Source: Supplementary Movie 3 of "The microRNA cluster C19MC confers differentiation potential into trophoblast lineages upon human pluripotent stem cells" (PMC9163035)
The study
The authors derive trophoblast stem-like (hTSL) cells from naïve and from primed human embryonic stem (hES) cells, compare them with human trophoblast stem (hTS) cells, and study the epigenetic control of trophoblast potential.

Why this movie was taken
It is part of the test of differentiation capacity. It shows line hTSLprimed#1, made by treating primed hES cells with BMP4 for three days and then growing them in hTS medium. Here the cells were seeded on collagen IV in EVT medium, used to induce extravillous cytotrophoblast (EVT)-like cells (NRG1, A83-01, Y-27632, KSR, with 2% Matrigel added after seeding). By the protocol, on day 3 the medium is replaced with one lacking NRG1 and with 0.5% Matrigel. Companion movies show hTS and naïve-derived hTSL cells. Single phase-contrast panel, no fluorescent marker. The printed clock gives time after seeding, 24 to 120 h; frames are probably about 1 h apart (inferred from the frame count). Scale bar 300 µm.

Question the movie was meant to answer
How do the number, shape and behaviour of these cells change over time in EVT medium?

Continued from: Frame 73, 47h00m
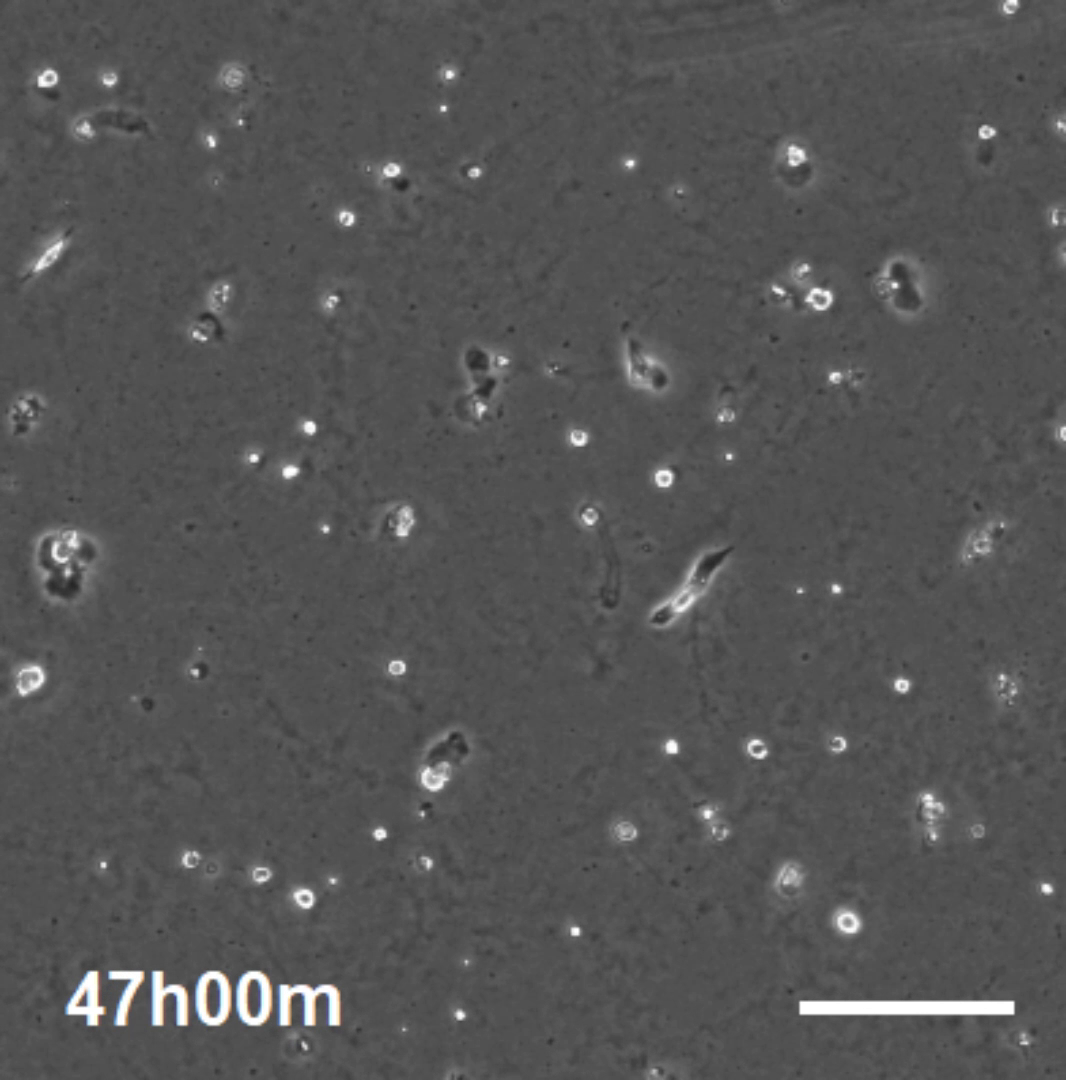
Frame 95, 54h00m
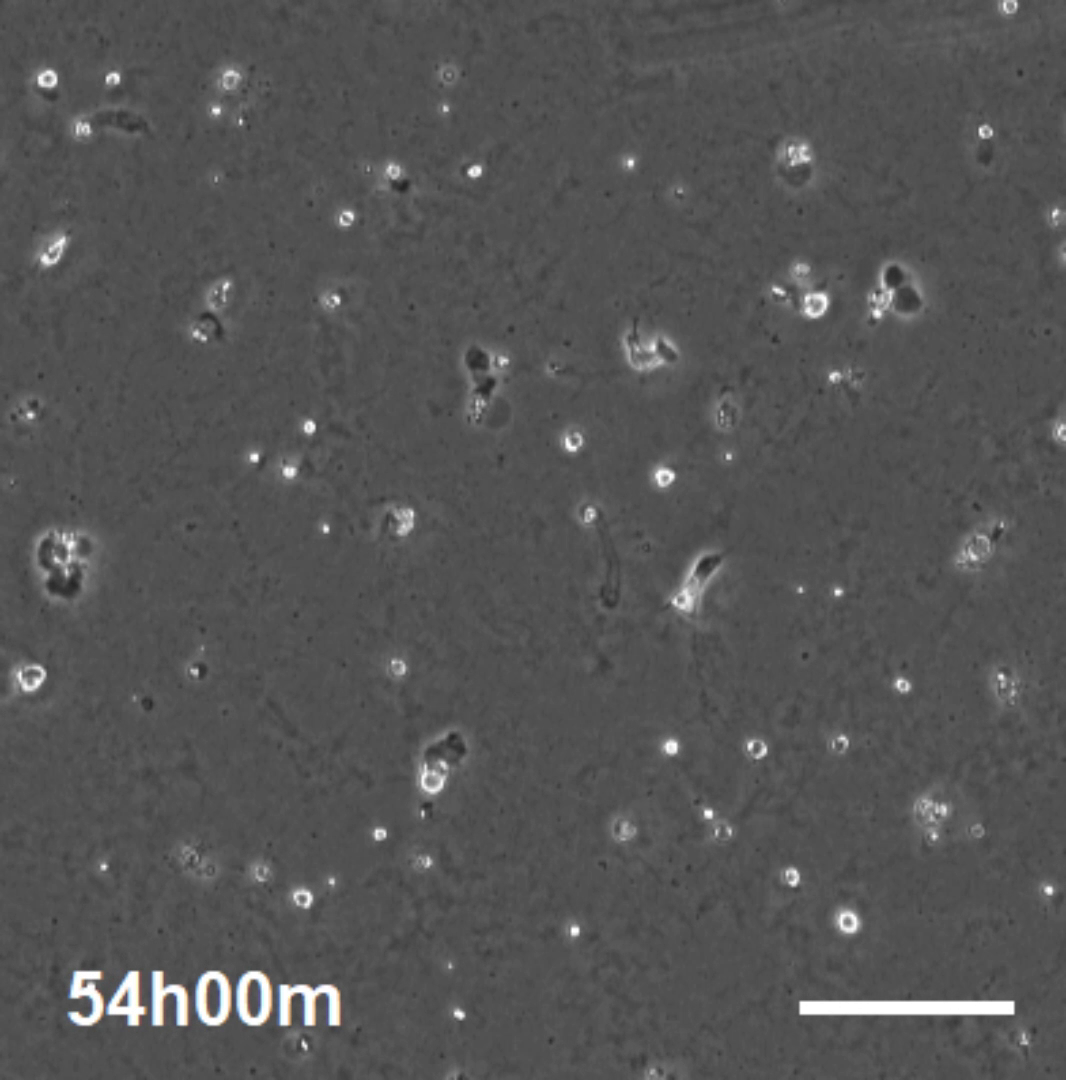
The few cells that had spread are now losing their hold on the matrix. In the spindle right of centre, the already blunt lower end pulls in further between 49 and 50 h and the body thickens there; the opposite tip withdraws later, leaving the cell about 115 µm long, down from 160 at 47 h. The edge spindle holds until 52 h, then shortens to about 60 µm by 54 h. The teardrop cell first bends into a crescent, then becomes a thick, pronged form. Adhesions probably fail one site at a time, leaving residual contractility to draw in the cell body despite ROCK inhibition; early death or remodelling are alternatives. NRG1 withdrawal is not due until day 3, so it cannot explain this.

Death continues: a small round lower-left cell breaks into faint granules around 52 h, and the left-edge cluster dwindles. The cell by the upper-right dark patch still shifts, but no cell visibly divides.

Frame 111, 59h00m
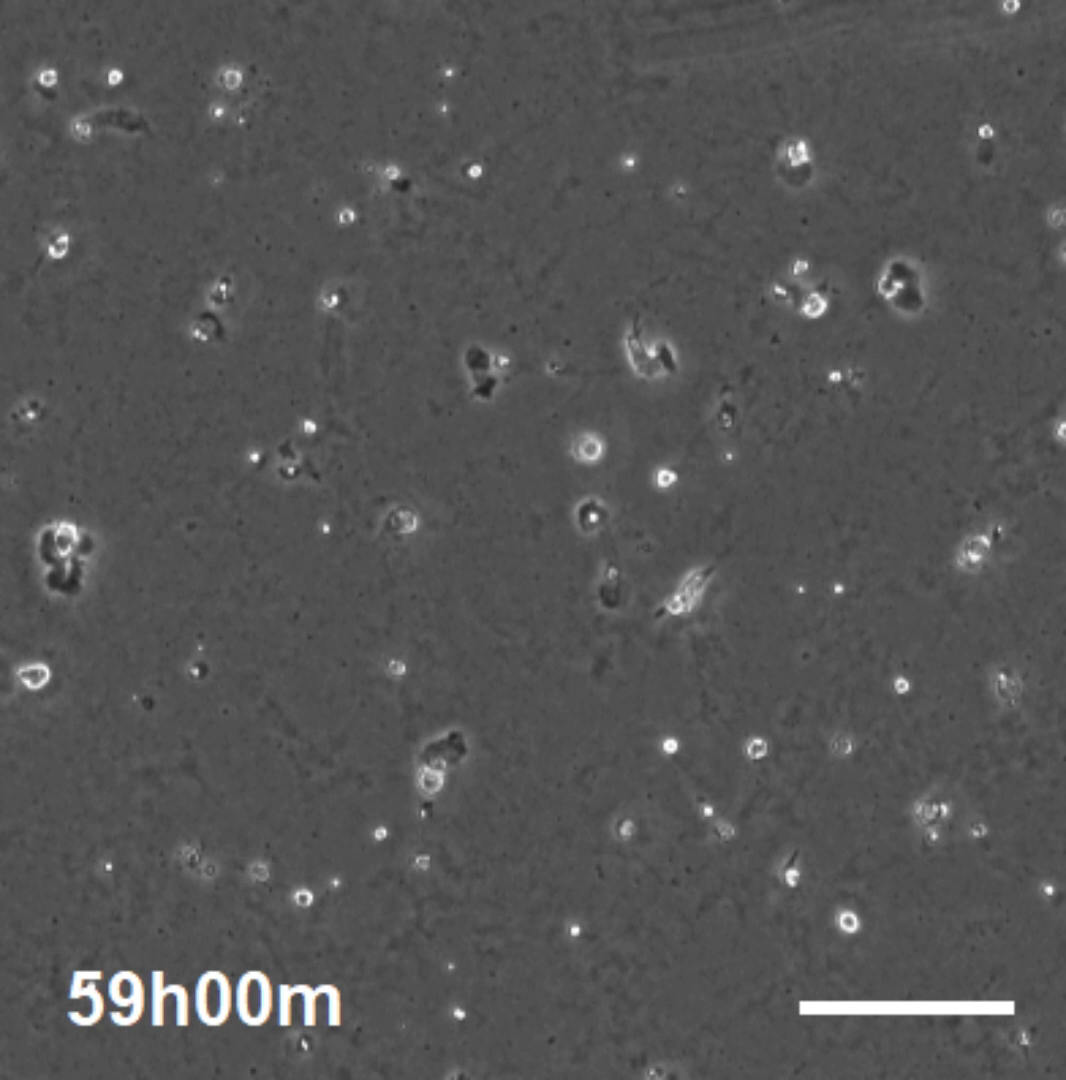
The surviving spread cells keep remodelling their adhesions without gaining ground, so my reading that polarized cells were losing their hold fits some of them but not all. The spindle right of centre stays about 100 µm long: its broad upper end narrows while a thin process grows from the lower end, suggesting adhesion is shifted between poles. The former teardrop cell straightens around 57 h, then returns to a pronged crescent, so it is alive and contractile but does not keep one axis. The edge spindle continues to fail, rounding to a compact body with a thin tail.

Near the centre, one compact cell becomes lobed, then rounds and enlarges to nearly 50 µm; swelling is likelier than division, since no daughters separate. Just below it, another abruptly becomes a dark disc with a bright core at 57 h, perhaps membrane failure or flattening. Granular bodies with pale discs appear and vanish between hours, probably loosely attached, ballooning cells. Only a small lower-right cell newly extends a process. Net growth is still absent.

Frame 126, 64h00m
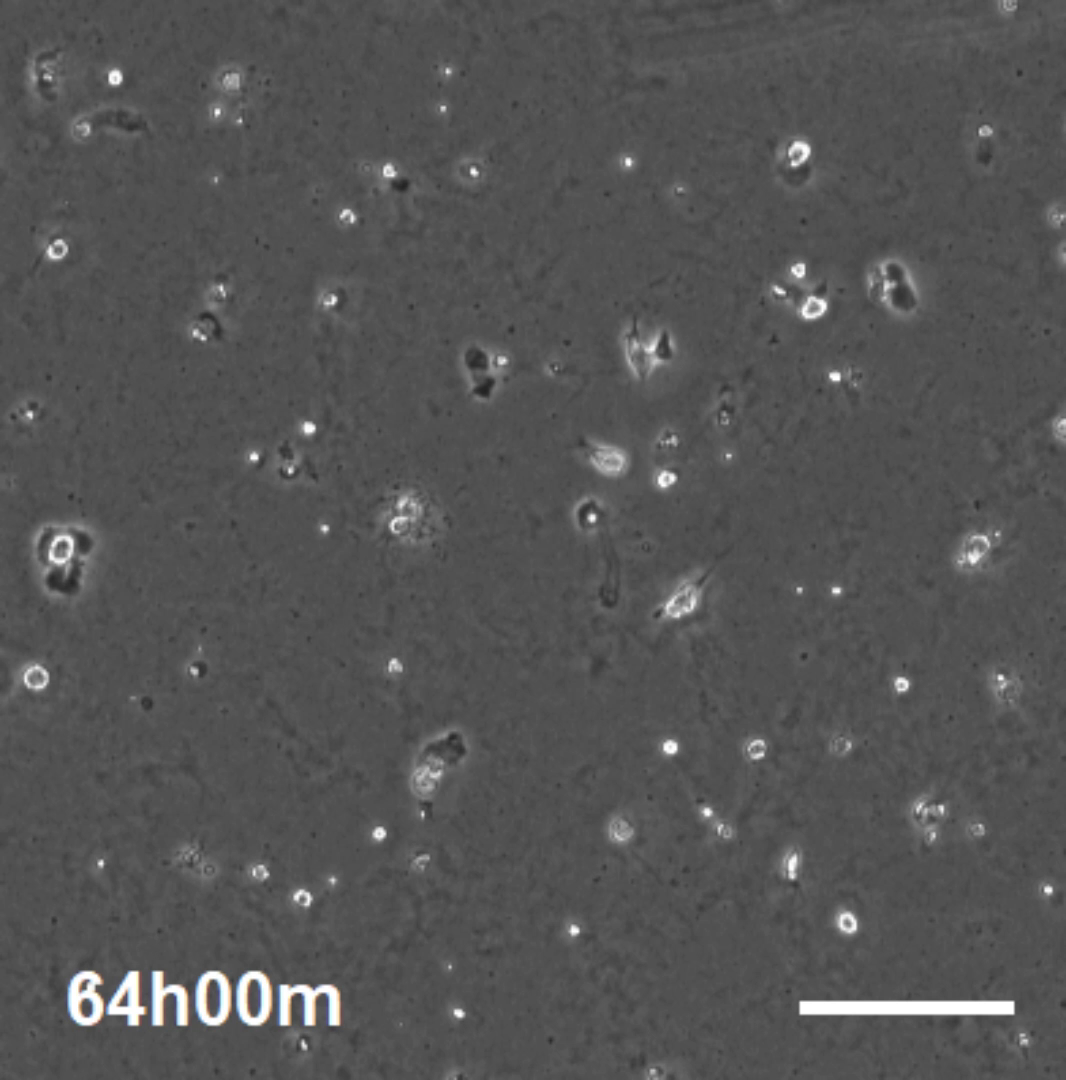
A late recruit joins the few matrix-engaged cells while others break down, so slow spreading and continuing death balance without net growth. The central round cell, whose enlargement I called swelling, dims, becomes oval by 62 h and sends out processes from one side, reaching about 75 µm long by 64 h; it was more likely beginning to spread. This shows that a cell can stay round until more than two days after seeding and still polarize.

The crescent cell swings its broad lower end through a wide arc around a nearly fixed thin upper process: it is straight at 61–62 h, bends at 63 h and is a pronged crescent again by 64 h. Its lower adhesions probably turn over while the upper one holds. The spindle right of centre keeps its length, but the left-edge spindle has rounded to a ball with a thin tail.

The granular cell left of centre comes apart into a halo of particles about 90 µm wide by 62 h, and a compact upper-left cell turns ragged within the last hour; both suggest apoptotic fragmentation or lysis. No division is visible.

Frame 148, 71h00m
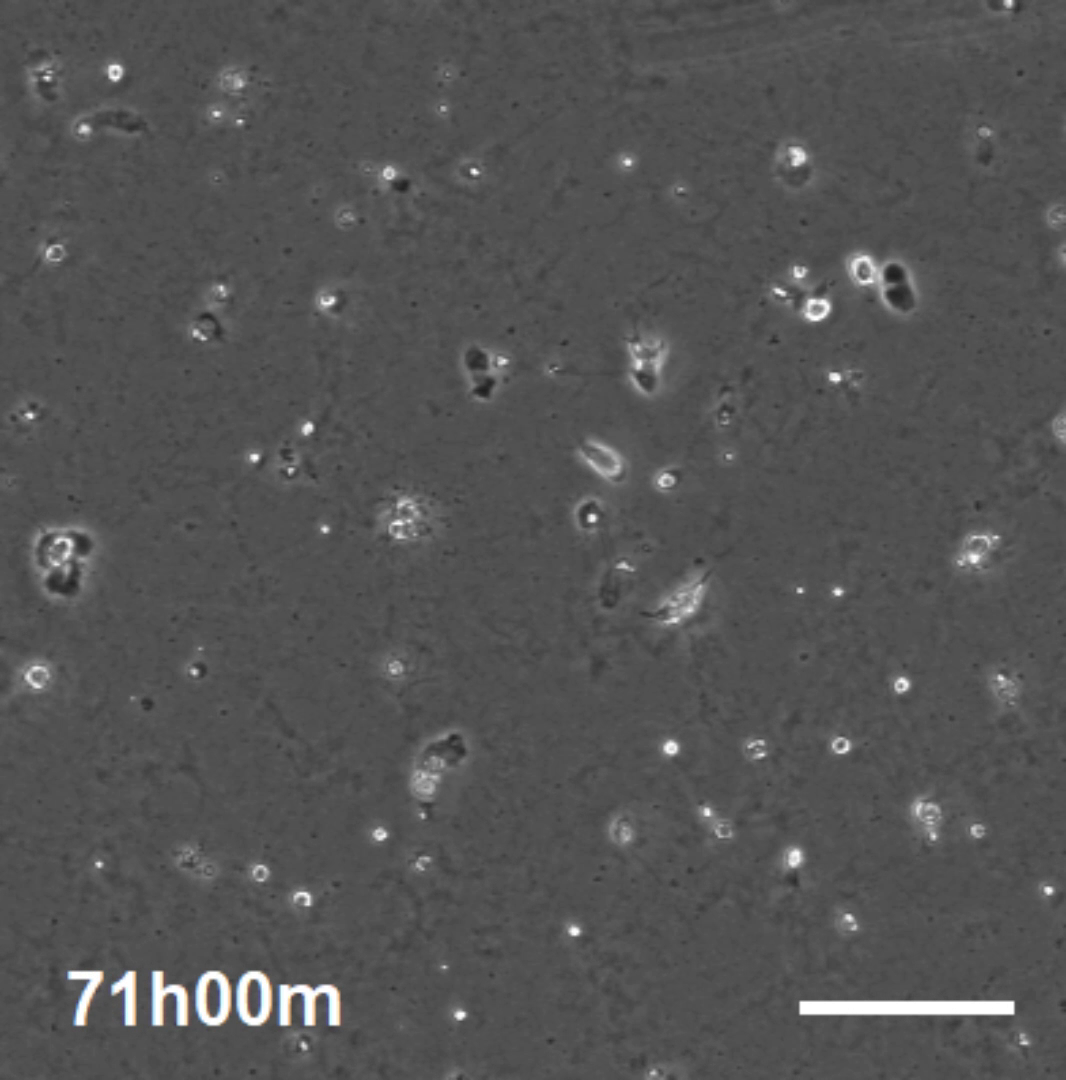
The matrix-engaged cells keep remodelling without dispersing, so adhesion, not protrusion alone, still seems limiting just before the scheduled NRG1 withdrawal. The late central recruit slims into a smooth, elongated cell about 90 µm long, holding its polarity in place. The spindle right of centre flattens and broadens, losing its long upper process while fine processes fan from its lower end. Above them, the crescent cell keeps swinging its dark lower end around the fixed upper process: out sideways at 67 h, stretched into a V at 68 h, arched at 70 h and pointing down again by 71 h, still about 100 µm long. New contacts at that end probably form and fail within an hour or two, so the cell probes the matrix without gaining a second lasting anchor.

The cell on the upper-right dark patch draws in and rounds up beside it by 69 h, exposing the patch intact, which strengthens the hollow-or-track reading.

The small lower-right cell that had extended a process rounds up, and a nearby round cell turns granular by 71 h, probably dying. A granular body with a pale disc hops between sites, more like drift than migration. No division or net growth is visible.

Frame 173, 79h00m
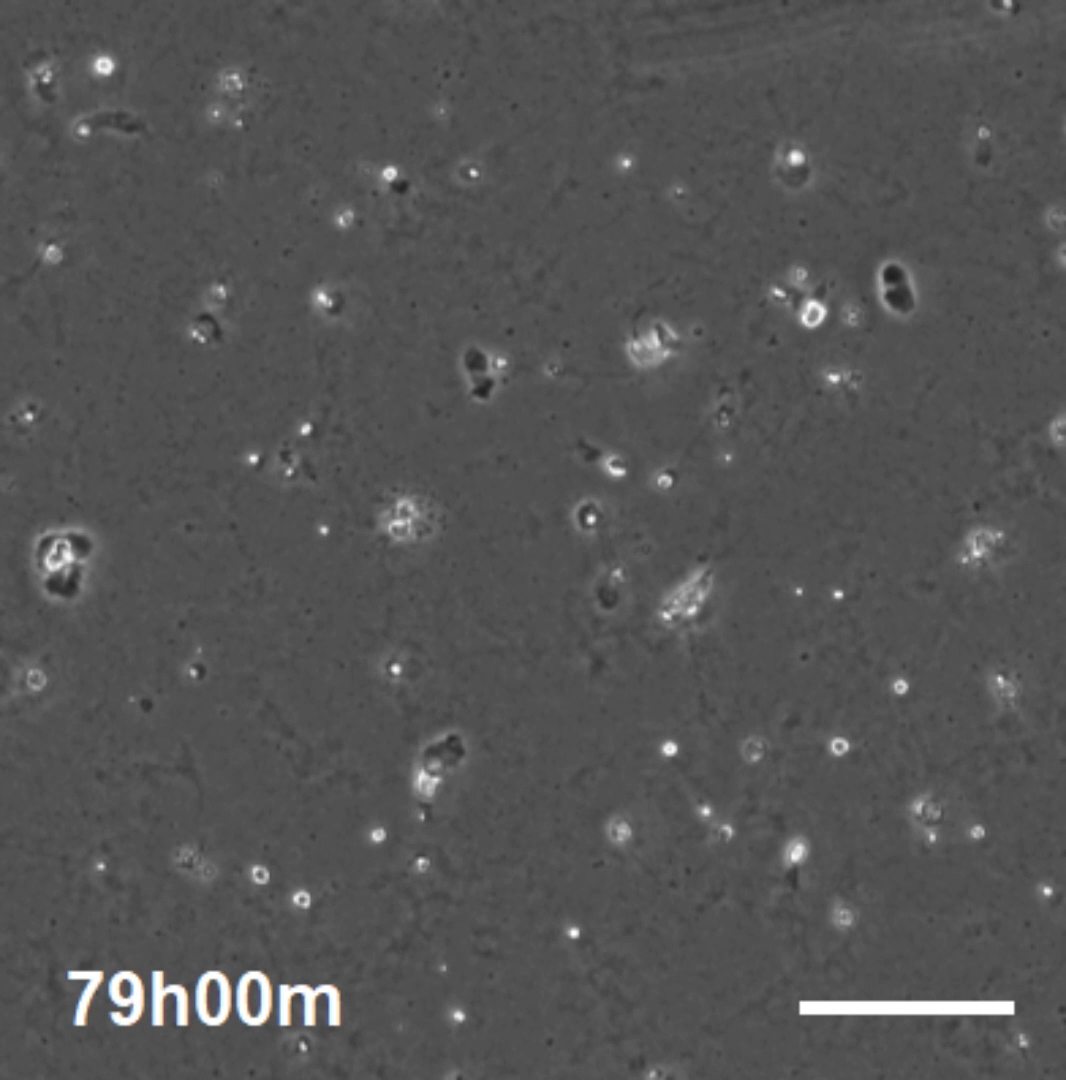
The last matrix-engaged cells are failing around day 3. NRG1 withdrawal cannot be the sole cause, because the left-edge spindle rounded at 53–54 h, about 18 h before the scheduled change. For the late central recruit the timing does coincide: it collapses from a smooth elongated cell to a compact ball between 71 and 72 h, then shrinks to a small bright crescent beside a bare dark patch. In placental explants NRG1 suppresses trophoblast apoptosis (PMC4712818), so its loss could contribute later, but the frames do not show when the medium was changed and most cells do not alter abruptly at that hour. Such fast collapse suggests its adhesions released together under residual contractility, early death being an alternative.

The spindle right of centre withdraws its fine lower processes by 72 h, then hardly changes, granular and still, so it may be arrested or dying. Only the crescent cell clearly keeps remodelling, stretching and contracting without dispersing.

The cell beside the upper-right patch stays round to 73 h, fragments by 75 h and leaves a faint remnant. A round cell near the lower left edge fades to a pale granular body, and the lobed right-edge cell loses its outline by 79 h; both are probably dying. No division is visible.

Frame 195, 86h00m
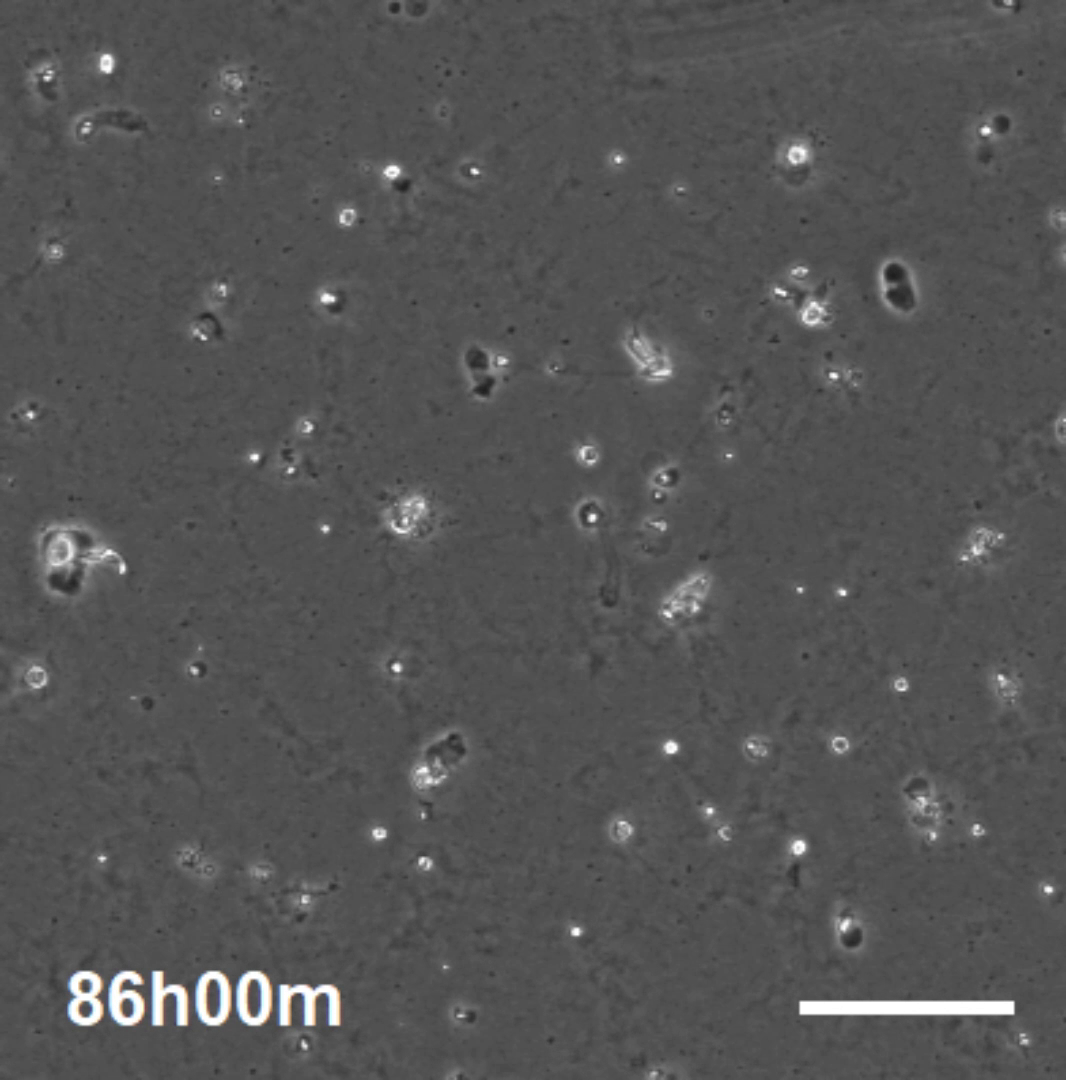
The population keeps losing cells, but a few survivors can still protrude or shift, so this is attrition with restless survivors rather than complete arrest. In the lower left, a smooth round cell abruptly becomes ragged and low-contrast between 80 and 81 h, consistent with apoptotic fragmentation or membrane failure. Its neighbour fades more gradually to a faint body, but it also dimmed and recovered between about 54 and 66 h, so this need not be death. The crescent cell keeps bending and re-extending in place, whereas the granular spindle hardly changes, which strengthens the arrested-or-dying reading.

The large left-edge cell acquires a hooked process reaching about 45 µm outward between 84 and 86 h, late evidence of protrusion unless it is an attached fragment. The late central recruit shifts about 40 µm onto its dark patch and rounds up; residual motility or passive displacement could explain this.

Two cells balloon in the last hours. An upper-right cell brightens at 82–84 h and bears a round dark disc by 85 h, and a granular lower-right body that had condensed by 84 h does the same by 86 h; each keeps a small bright remnant beside the disc. Nothing had sat at either place, so my hollow-or-track reading does not cover these shapes. Membrane ballooning of this kind accompanies secondary necrosis in other cells (PMC5216131). No clear division or net growth appears.

